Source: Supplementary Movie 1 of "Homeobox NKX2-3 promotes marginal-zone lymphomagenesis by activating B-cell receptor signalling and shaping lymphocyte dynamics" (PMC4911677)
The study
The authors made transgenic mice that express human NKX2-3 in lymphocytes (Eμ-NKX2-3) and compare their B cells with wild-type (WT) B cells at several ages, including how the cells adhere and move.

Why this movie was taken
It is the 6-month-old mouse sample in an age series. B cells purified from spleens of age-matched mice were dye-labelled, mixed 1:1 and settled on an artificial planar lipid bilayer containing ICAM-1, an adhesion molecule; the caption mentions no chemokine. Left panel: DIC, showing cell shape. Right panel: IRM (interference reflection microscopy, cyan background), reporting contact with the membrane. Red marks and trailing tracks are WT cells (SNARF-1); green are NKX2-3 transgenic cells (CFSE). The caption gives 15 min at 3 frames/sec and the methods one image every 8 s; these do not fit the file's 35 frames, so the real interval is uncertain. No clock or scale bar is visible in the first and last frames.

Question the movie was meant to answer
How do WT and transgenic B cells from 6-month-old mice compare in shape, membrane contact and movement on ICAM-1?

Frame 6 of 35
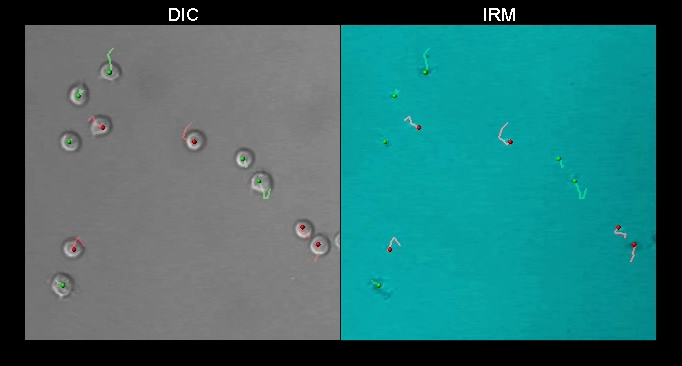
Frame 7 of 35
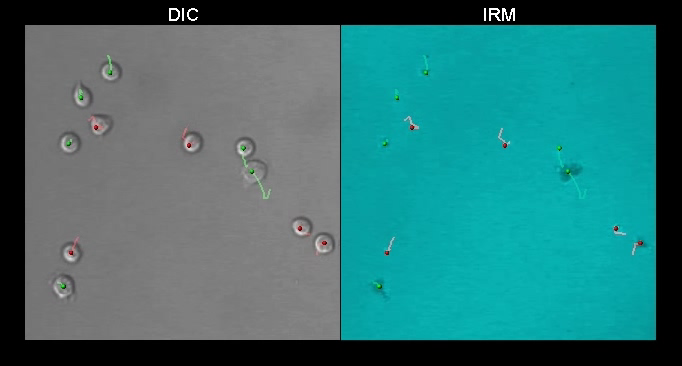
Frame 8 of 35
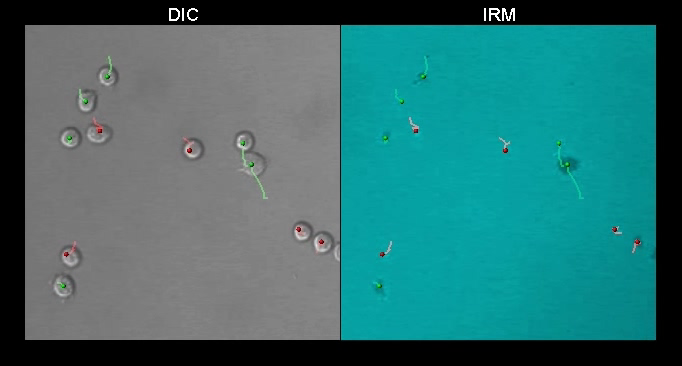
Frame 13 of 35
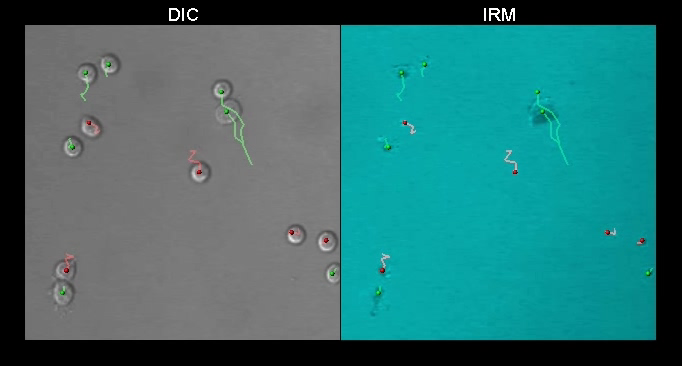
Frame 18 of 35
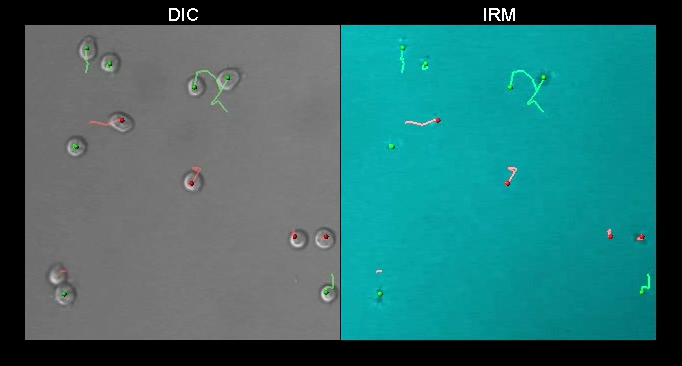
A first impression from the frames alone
A round cell without a clear footprint shadows the crawler, first just ahead of it and later at a distance. Seen: the partner hardly moves until the crawler sets off. It then stays ahead for about three diameters (frames 6-15), with a visible gap at frame 9. When the crawler turns away (frames 16-20), the partner stops and comes back a little toward it. Around frames 21-28 its sideways shifts follow those of the crawler, although the two are up to about two diameters apart. From about frame 29 the crawler leaves and the partner stays, so the coupling seems to end. Inference: pushing could explain the touching phases but not following across a gap. A thin membrane tether, local fluid drag or a short-range cue are candidates, and chance in one pair is not excluded.

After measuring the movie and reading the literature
A crawling B cell pushes a loose neighbour
A crawling B cell shoves a round, poorly attached neighbour ahead of it while they touch, as touching cells do in all six movies; a few later steps also match across a small gap, but this rests on about four steps of one pair.

The deciding mechanism tests (imaging or cutting a link, finer sampling) cannot be run on these files, and one test I added went against my first reading. I state that first: across the gap there is a correlation that contact pushing does not fully explain.

The early phase is clear. One transgenic B cell is round, with no clear contact shadow on ICAM-1 in 35 of 35 frames; its neighbour makes dark footprints and crawls. When the crawler arrives at about frame 6, the round cell's steps rise from 2.9 to 12.1 px per frame, and it moves away in 9 of 9 steps over nearly four diameters. Outlines are joined or within 4 px; the reported gap at frame 9 is not there. Contact pushing is general in this series: excluding this pair, a neighbour moves away in 31 of 35 steps, in 19 of 20 pairs, when a touching cell advances. The same neighbours' steps at other times give zero.

The late phase is mixed. Sideways following, as described, is not seen: the x correlation in 21-28 is -0.52 and the tangential correlation in 15-29 is -0.14. But along the line joining the cells, steps correlate at 0.75 with the authors' dots and 0.57 with outline centres. In 4 of 5 steps when the crawler recedes in this period, the partner follows, which pushing cannot do. Against a strong claim: without four steps the value falls to about 0.25 and is not significant; the crawler is clipped by the image edge for some steps; after frame 30 the coupling is gone. The window was picked by eye, and of 47 pairs with comparable gapped windows this one ranks second (0.75, against 0.79 and 0.72 in two others). Pooled over other pairs, a neighbour also moves slightly away from an approaching cell across a gap of 0.5-1.2 diameters (75 of 126 steps, 0.09 radius, p=0.0004). Unseen contact between frames could give this; so could weak drag.

I conclude: contact pushing early (shown in geometry, force inferred); late, one probable nudge at 26->27 plus jitter and selection is my preferred account at about 0.65. A slack or sticky link stays open. The claim covers one pair for following, and 20 other pairs for pushing.

The paper plots single-cell speed and polarization, not pairs. The nearest opened paper shows Dictyostelium moving beads after contact; what is left as new is only the cell type and setting.

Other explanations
Slack or elastic membrane link, or cell-cell stickiness with thin processes: would give axial coupling in both directions and no sideways coupling, which is what the late steps show. Against: no link in contrast-stretched DIC, opposed steps at 16->17 and 20->21, and the crawler leaves freely at 30-34 (axial r -0.67). ~15% for the late phase. 
Local fluid drag: the small pooled gap effect (0.09 radius) fits it or unseen contact of elongated cells, but would need sideways coupling too, and drag on receding is not seen in other pairs. ~7%. 
Short-range cue: does not predict same-frame axial coupling of both signs. ~3%. 
Chance: the window was chosen because it looked coupled. Over each pair's best 14-step gapped window this pair (0.75) ranks 2nd of 47; others reach 0.79 and 0.72, including WT-transgenic pairs; other windows' 95th percentile is 0.48. Unusual, not unique. 
Edge clipping or drift: clipping touches steps 20-24 only; drift rejected. Mutual dragging in contact: possible component.

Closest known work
PMC6364505 (opened by passages), nearest: crawling Dictyostelium meet microparticles that stay still until contact; 24 of 44 collisions (55%) succeeded in moving the particle with the cell. Same: passive object moves only after contact with a crawling cell and can be lost. Differs: amoeba, inert beads, adhesive dragging. 
PMC5847236 (opened by passages): lattice model of cells shoving resident cells. Same: contact shoving. Differs: model of crowded cells. 
PMC4361886 (abstract only): model of deformable-cell collisions aligning motion. 
PMC4911677 (source): clustering of transgenic cells; no pair motion. 
PMC1088047, remembered as motile B-T conjugates, could not be opened: a lead only. 
Left as new: only that the pushed object is a B cell with no clear footprint on an ICAM-1 bilayer. In 8 searches I found nothing on following across a gap by B cells.

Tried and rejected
My first draft called the late phase no better than chance, using full-vector correlation (21-26: r=0.50, circular-shift p=0.15). Splitting the steps into axial and tangential parts showed real axial correlation, so that claim is withdrawn. 
Sorting gapped steps by end-of-step gap (stays apart +0.136, ends close -0.075) is not used: it selects on the neighbour's own move. 
Border-dominated registration was replaced by the single speck (frame 17 interpolated). Watershed outlines are unstable when cells touch; dots were the main positions and outlines a check. Failed outlines (~30 px area) distort some gaps; a check repeats the push test with movie-median radii and the result holds. Lag analysis is not relied on. Order-permutation inside 6-15 gives p=0.70 because both move steadily one way, so contact geometry and onset carry that phase. Not runnable: membrane-dye imaging, tether cutting, and finer time sampling; the mechanism test therefore remains undone.

